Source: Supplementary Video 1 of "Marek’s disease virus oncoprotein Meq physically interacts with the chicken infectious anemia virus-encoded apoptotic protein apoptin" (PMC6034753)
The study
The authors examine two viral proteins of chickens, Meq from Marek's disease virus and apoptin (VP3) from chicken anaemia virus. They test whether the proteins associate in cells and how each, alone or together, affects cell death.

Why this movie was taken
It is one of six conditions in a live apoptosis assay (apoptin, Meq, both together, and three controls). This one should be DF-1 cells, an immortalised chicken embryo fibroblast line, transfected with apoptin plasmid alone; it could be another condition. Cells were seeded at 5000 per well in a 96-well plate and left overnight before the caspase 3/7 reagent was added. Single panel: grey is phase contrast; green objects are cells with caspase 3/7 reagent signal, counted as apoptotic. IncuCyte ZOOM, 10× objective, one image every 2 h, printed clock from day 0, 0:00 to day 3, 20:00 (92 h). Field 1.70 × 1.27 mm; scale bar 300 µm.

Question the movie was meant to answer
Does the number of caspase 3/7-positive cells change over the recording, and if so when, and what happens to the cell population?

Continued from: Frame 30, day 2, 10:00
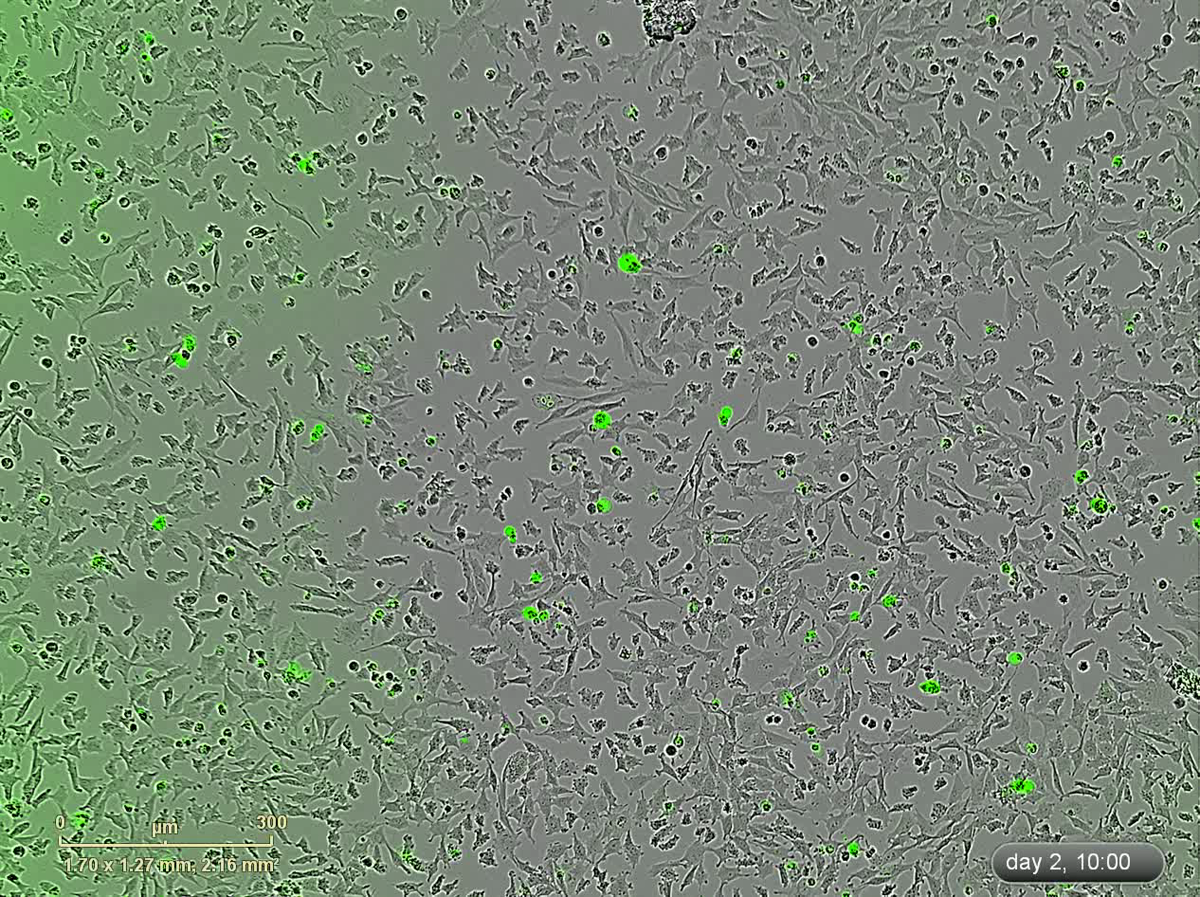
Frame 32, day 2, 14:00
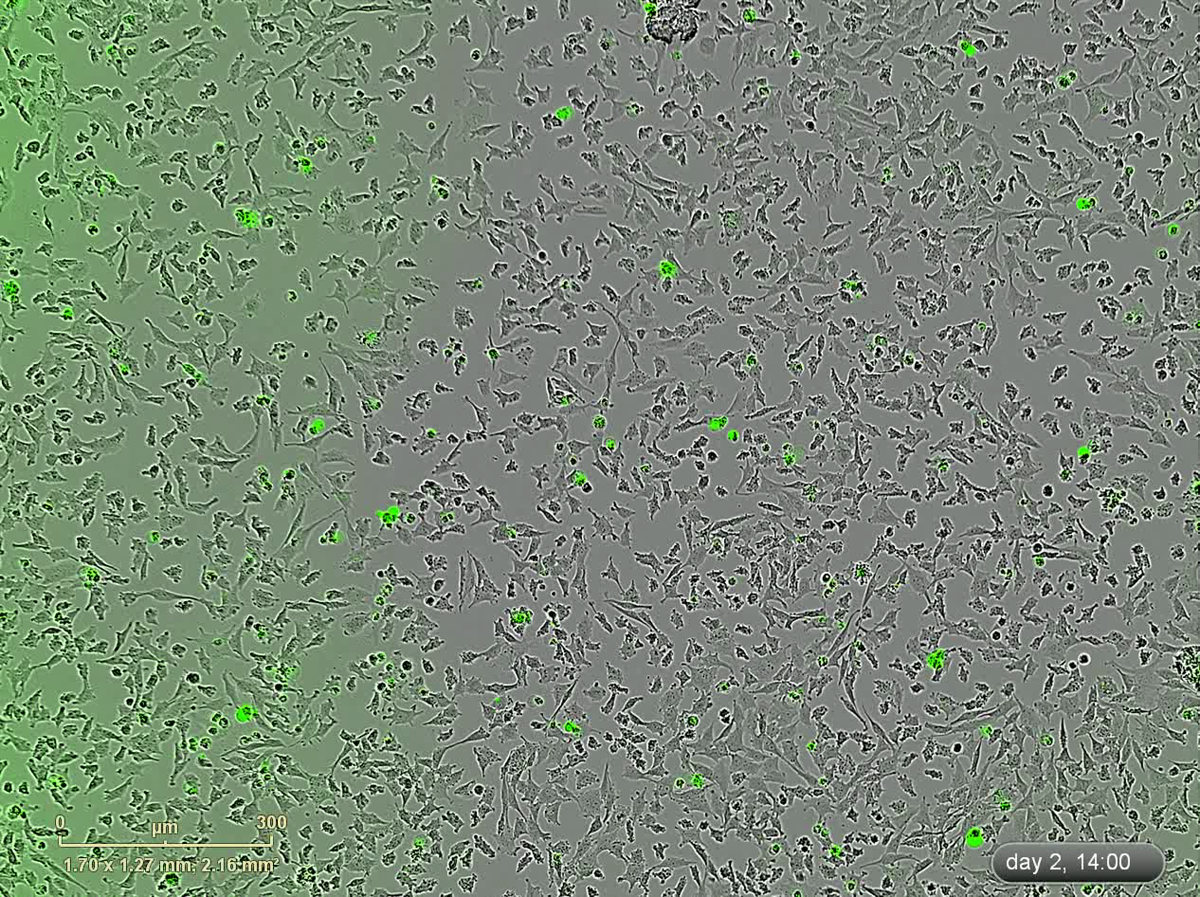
Bright apoptosis reaches its maximum and begins to ease. Strongly caspase 3/7-positive cells edge up to about thirty at 12:00 and fall to about twenty-five by 14:00, so the rise that began at 8:00 lasts at least 6 h and is more than a brief fluctuation. Many of the brightest cells are smooth, swollen discs bulging from a granular body, probably ballooned membrane holding labelled DNA. In colon cancer cells, apoptin can trigger such swelling when caspase-3 cleaves gasdermin E (PMC8741846), but similar discs occur in the control wells.

Single deaths show these phases. A round cell near the lower-right corner goes from weakly to strongly positive between 12:00 and 14:00. A swollen cluster near the centre, strongly positive at 12:00, is reduced by 14:00 to a granular remnant with a faint diffuse halo, consistent with membrane rupture spilling labelled DNA. By contrast, a cell above the centre stays positive throughout these 4 h but turns ragged and lobed, as expected of slower breakdown.

The negative fibroblasts show no net gain, and covered area slips slightly. They still crawl and rebuild spindle bundles, but many are short and knobbly. Retraction from crowding or nutrient depletion remains as plausible as apoptin toxicity.

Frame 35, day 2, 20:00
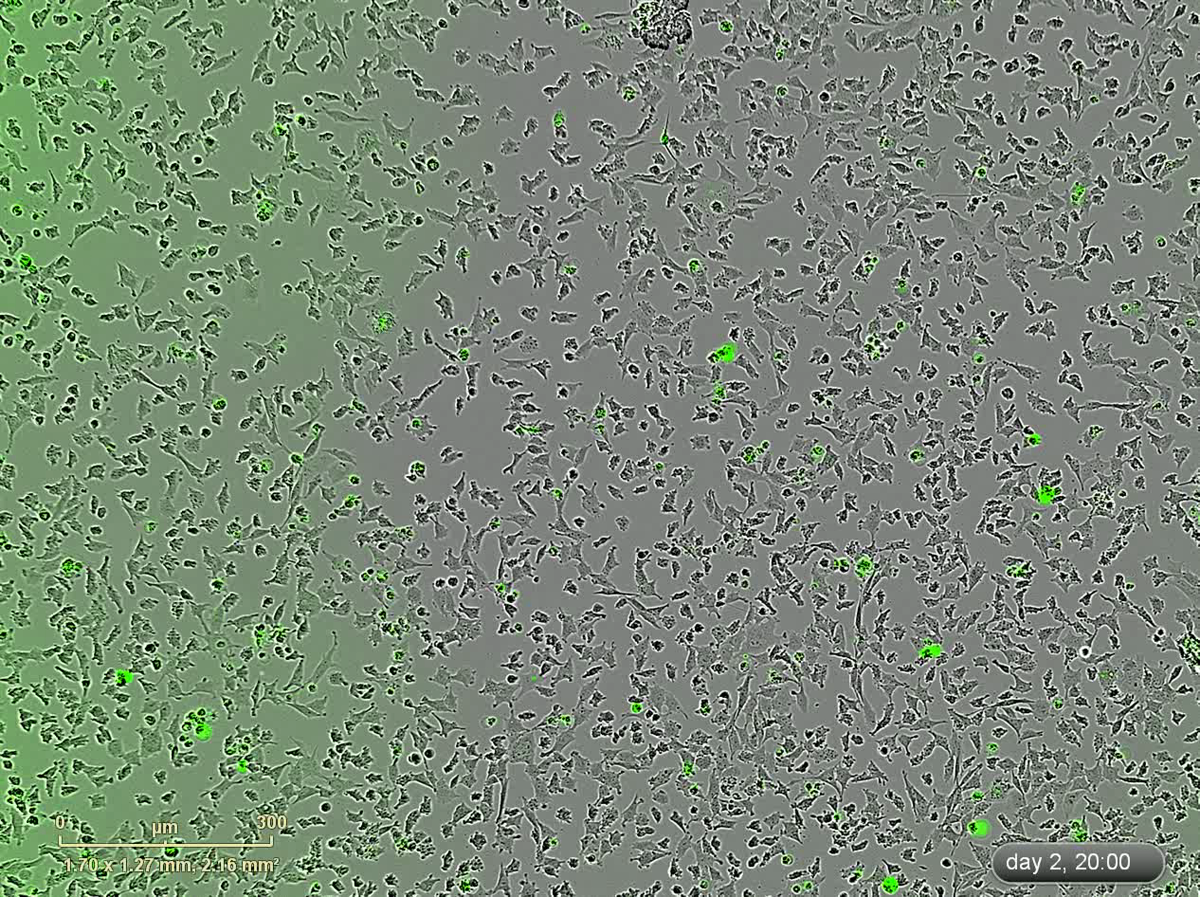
Bright caspase 3/7-positive cells now fade faster than new ones replace them: strong positives drop from about twenty-five to twenty at 16:00 and twelve or thirteen by 18:00–20:00. All positives, weak ones included, stay near 115, so many dying cells pass into dim, granular remnants that persist. Death has not stopped. To the right of centre, where a round, dark, negative cell stood at 14:00, a strongly positive cell appears by 16:00 as a smooth, swollen disc beside a ragged body. It keeps this form at 18:00 and looks more lobed at 20:00. Rounding may thus precede detectable caspase signal, with swelling following within 2 h. The ragged cell above the centre and the bright group left of centre lose most of their signal within 2 h, whereas a compact cell in the lower right and the cell near the lower-right corner remain positive throughout.

Most negative fibroblasts remain attached, but spindle bundles and thin sheets give way to shorter, knobbly, separate cells. Covered area shrinks while cell number stays flat, so cells are retracting rather than disappearing. The negative control, without caspase signal, shortens and rounds over the same hours, so ageing of the culture is a better explanation than apoptin.

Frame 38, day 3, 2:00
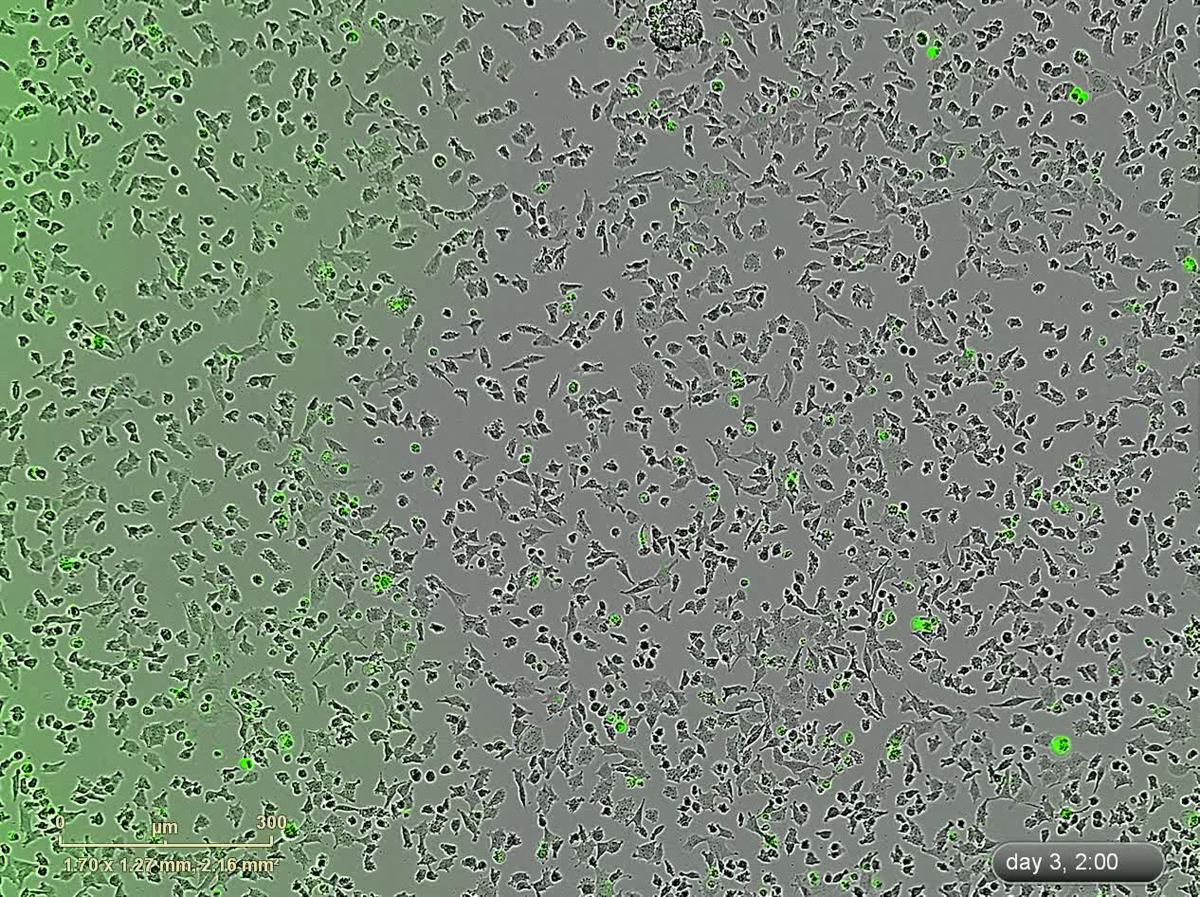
Apoptosis continues at a low, staggered rate, with bright deaths still slowly declining. Strongly caspase 3/7-positive fibroblasts number about sixteen at 22:00 and about ten by 2:00, while weakly positive or granular cells stay numerous, keeping the total near 120.

Individual cells move through death at very different speeds. Left of centre, a ragged cell is strongly positive by day 3, 0:00, with no bright signal at that spot at 22:00, and is mostly granules by 2:00. At the right, the swollen cell first bright at day 2, 16:00 is again smooth and round at 22:00, turns lobed at 0:00 and nearly loses its signal by 2:00. The cell near the lower-right corner that brightened at day 2, 14:00 also fades by 2:00, after about 10 h. A site in the lower right stays positive for all 6 h, although a neighbour could have taken over. A little above the corner, another large, smooth, round cell is bright only at 2:00, probably at an early, swollen stage.

Negative fibroblasts still shift and rebuild spindle groups, but small, round, dark cells become more common among them, as in the negative control. Waning adhesion in the ageing culture probably contributes, though some may be mitotic; most show no strong caspase signal, so rounding alone cannot be counted as apoptosis.

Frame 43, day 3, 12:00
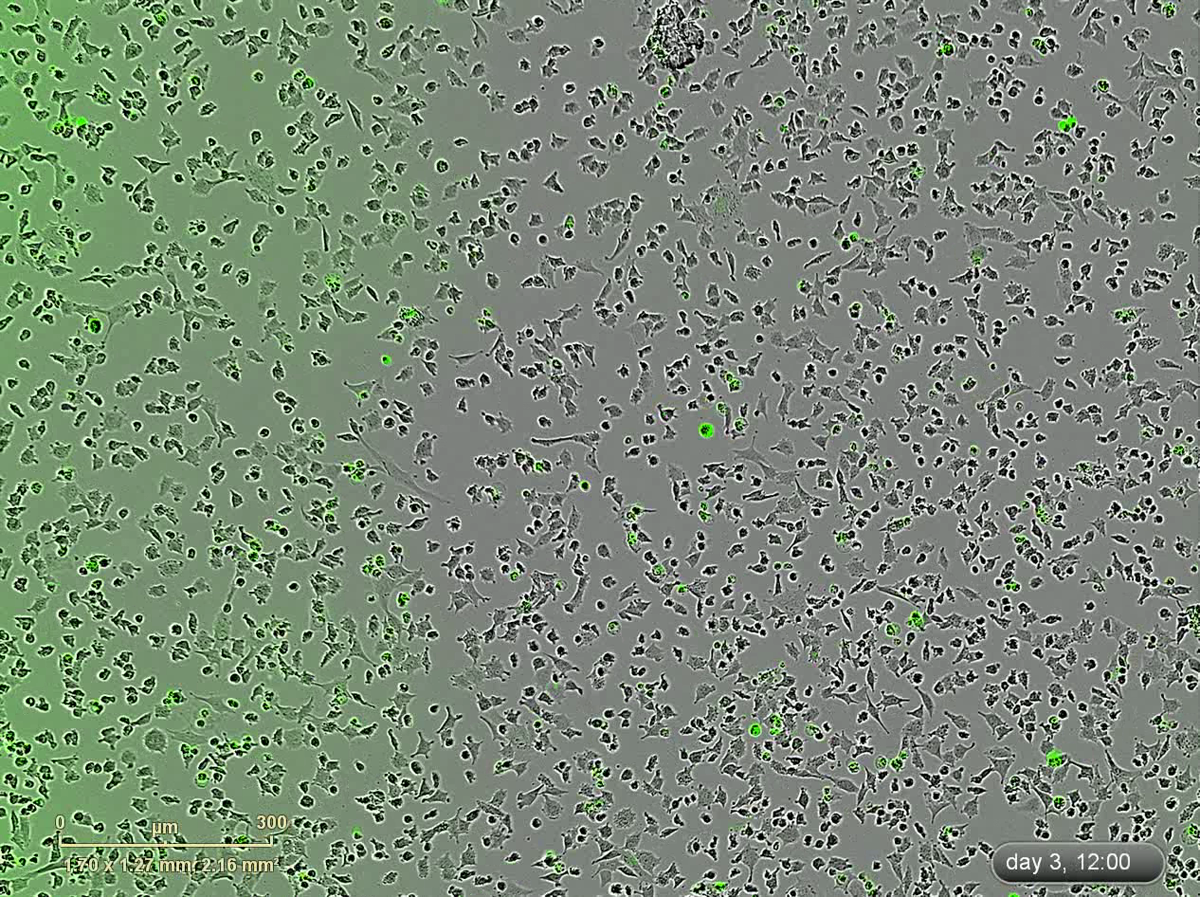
Apoptosis stays low and staggered, with strongly caspase 3/7-positive cells between about six and ten and total positives, mostly weak and granular, still around 120. Several bright ones are slow deaths rather than new ones. The large round cell near the lower-right corner stays bright for all 10 h: it is smooth and round until about 8:00, then looks irregular and lobed by 10:00–12:00. That favours an intact early stage followed by late fragmentation, with the membrane probably holding the labelled DNA in. The positive site in the lower right also lasts but turns granular, and one near the upper-right edge persists too. New entries continue: a round cell near the centre is bright by 10:00. With some signals lasting 10 h or more, the steady count may represent only a few new deaths per time point.

The negative fibroblasts show no net growth, and more are small, dark and rounded, though spindles and spread cells remain. The negative control, which shows almost no caspase signal, rounds up over the same hours, so failing adhesion in ageing medium is likelier than a late apoptin effect.

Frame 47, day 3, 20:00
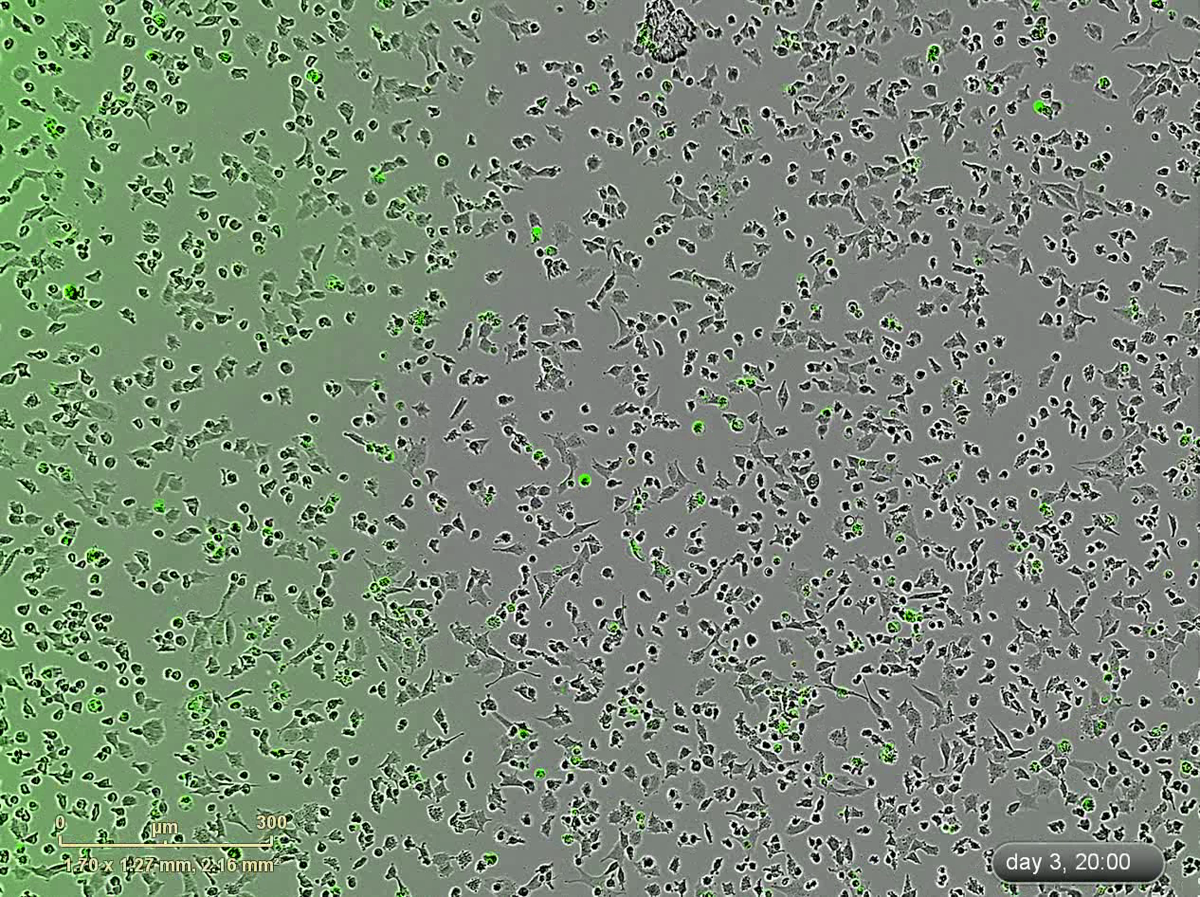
Apoptosis ends as a slow turnover, with strongly caspase 3/7-positive fibroblasts at or slightly below ten and many weak, granular remnants. The round cell near the centre stays positive for all 8 h as its signal shrinks, while a second round cell, to its lower left, brightens from a weak rim to strongly positive by 14:00 and remains so. By contrast, the large cell near the lower-right corner, already lobed at 12:00, loses its bright signal by 14:00, which fits membrane rupture after a long intact phase. In the lower-left region, another cell turns positive by 18:00 and is dimmer by 20:00.

Most fibroblasts remain negative; some still spread and form spindles, but many are small and rounded, with no net growth.

Across 92 h, signal is first visible at day 0, 16:00, probably when reagent was added. Strong positives reach about twenty-five at day 1, 22:00, peak at about thirty on day 2 near 12:00, then decline below ten, while total positives plateau at about 120–140, roughly a tenth of the cells. Cell number rises until about day 2, 4:00 and then holds without collapsing. Bright deaths on day 2 exceed those in the transfection control, which fits apoptin killing a minority; the late rounding, shared with the negative control, does not.

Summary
The culture, most likely DF-1 fibroblasts transfected with apoptin, combines two processes: attached cells crawl, spread and probably divide, while scattered cells activate executioner caspases and break down. No caspase 3/7 signal is visible until day 0, 16:00. At that time point the diffuse background also jumps, here and in every other well except the negative control, so the reagent was probably added then and earlier deaths could not be seen. Strong positives reach seven to ten by day 1, 4:00, about twenty-five at day 1, 22:00, dip to about ten, and peak at twenty-five to thirty at day 2, 8:00–14:00, then fall below ten. All positives, including weak granular ones, do not fall: they reach about 120 on day 2 and stay there, roughly a tenth of the cells. Positives stayed scattered, so each cell seems to have died on its own schedule.

Fibroblast number roughly doubles, then stays flat from about day 2, 4:00. Covered substrate peaks near four fifths of the field at day 2, 8:00 and shrinks to about two thirds by the end as cells shorten and round, with no clear fall in cell number. Apoptin expression was not shown.

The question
Yes, the number changes. Visible positives begin at day 0, 16:00, but the true onset is hidden by the probable timing of reagent addition. Bright positives peak at day 2, about 12:00, and decline by day 2, 18:00; total positives plateau, because dim remains persist. The positive fraction rises with the number, from about 4% at day 1, 4:00 to about a tenth late on. The population expands until about day 2, 4:00, holds its number, then retracts and rounds up. These counts depend on signal threshold and come from one field per well. In the transfection control, bright deaths are as common as here through day 1, but fall to ten or fifteen on day 2 while this well reaches about thirty. Total positives at the end are also about twice that control's. This supports a late excess of death beyond transfection stress. It does not prove apoptin is responsible, and the Meq well shows a similar level in its single field.

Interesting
1. Signal lifetime varies from about 2 h to at least 10 h, and many of the brightest cells are swollen, smooth discs. Two large cells near the lower-right corner stayed bright about 10 h each (day 2, 14:00 to day 3, 0:00; day 3, 2:00 to 12:00). Membrane rupture may end the bright stage. In colon cancer cells, apoptin causes such swelling through caspase-3 and gasdermin E (PMC8741846), but the control wells also show discs. The observation is secure, the cause a guess. Test: image every 10 min with a membrane-impermeant dye, with and without gasdermin E.

2. Late rounding is widespread among caspase-negative cells (day 3, 20:00) and occurs equally in the negative control, so neither apoptin nor transfection is needed. It could mean failing adhesion, starvation, mitosis or caspase-independent death. Test: change the medium, stain for phospho-histone H3 and viability.

3. Weak, granular caspase signal accumulates and persists; one patch over a thin, spread cell lasted at least 16 h (day 1, 12:00 to day 2, 4:00). These could be fragments resting on neighbours, or engulfed ones; fibroblasts can clear apoptotic cells (PMC5712531). Confidence in engulfment is low. Test: label dying cells with a pH-sensitive dye, image confocally, and block phosphatidylserine recognition.

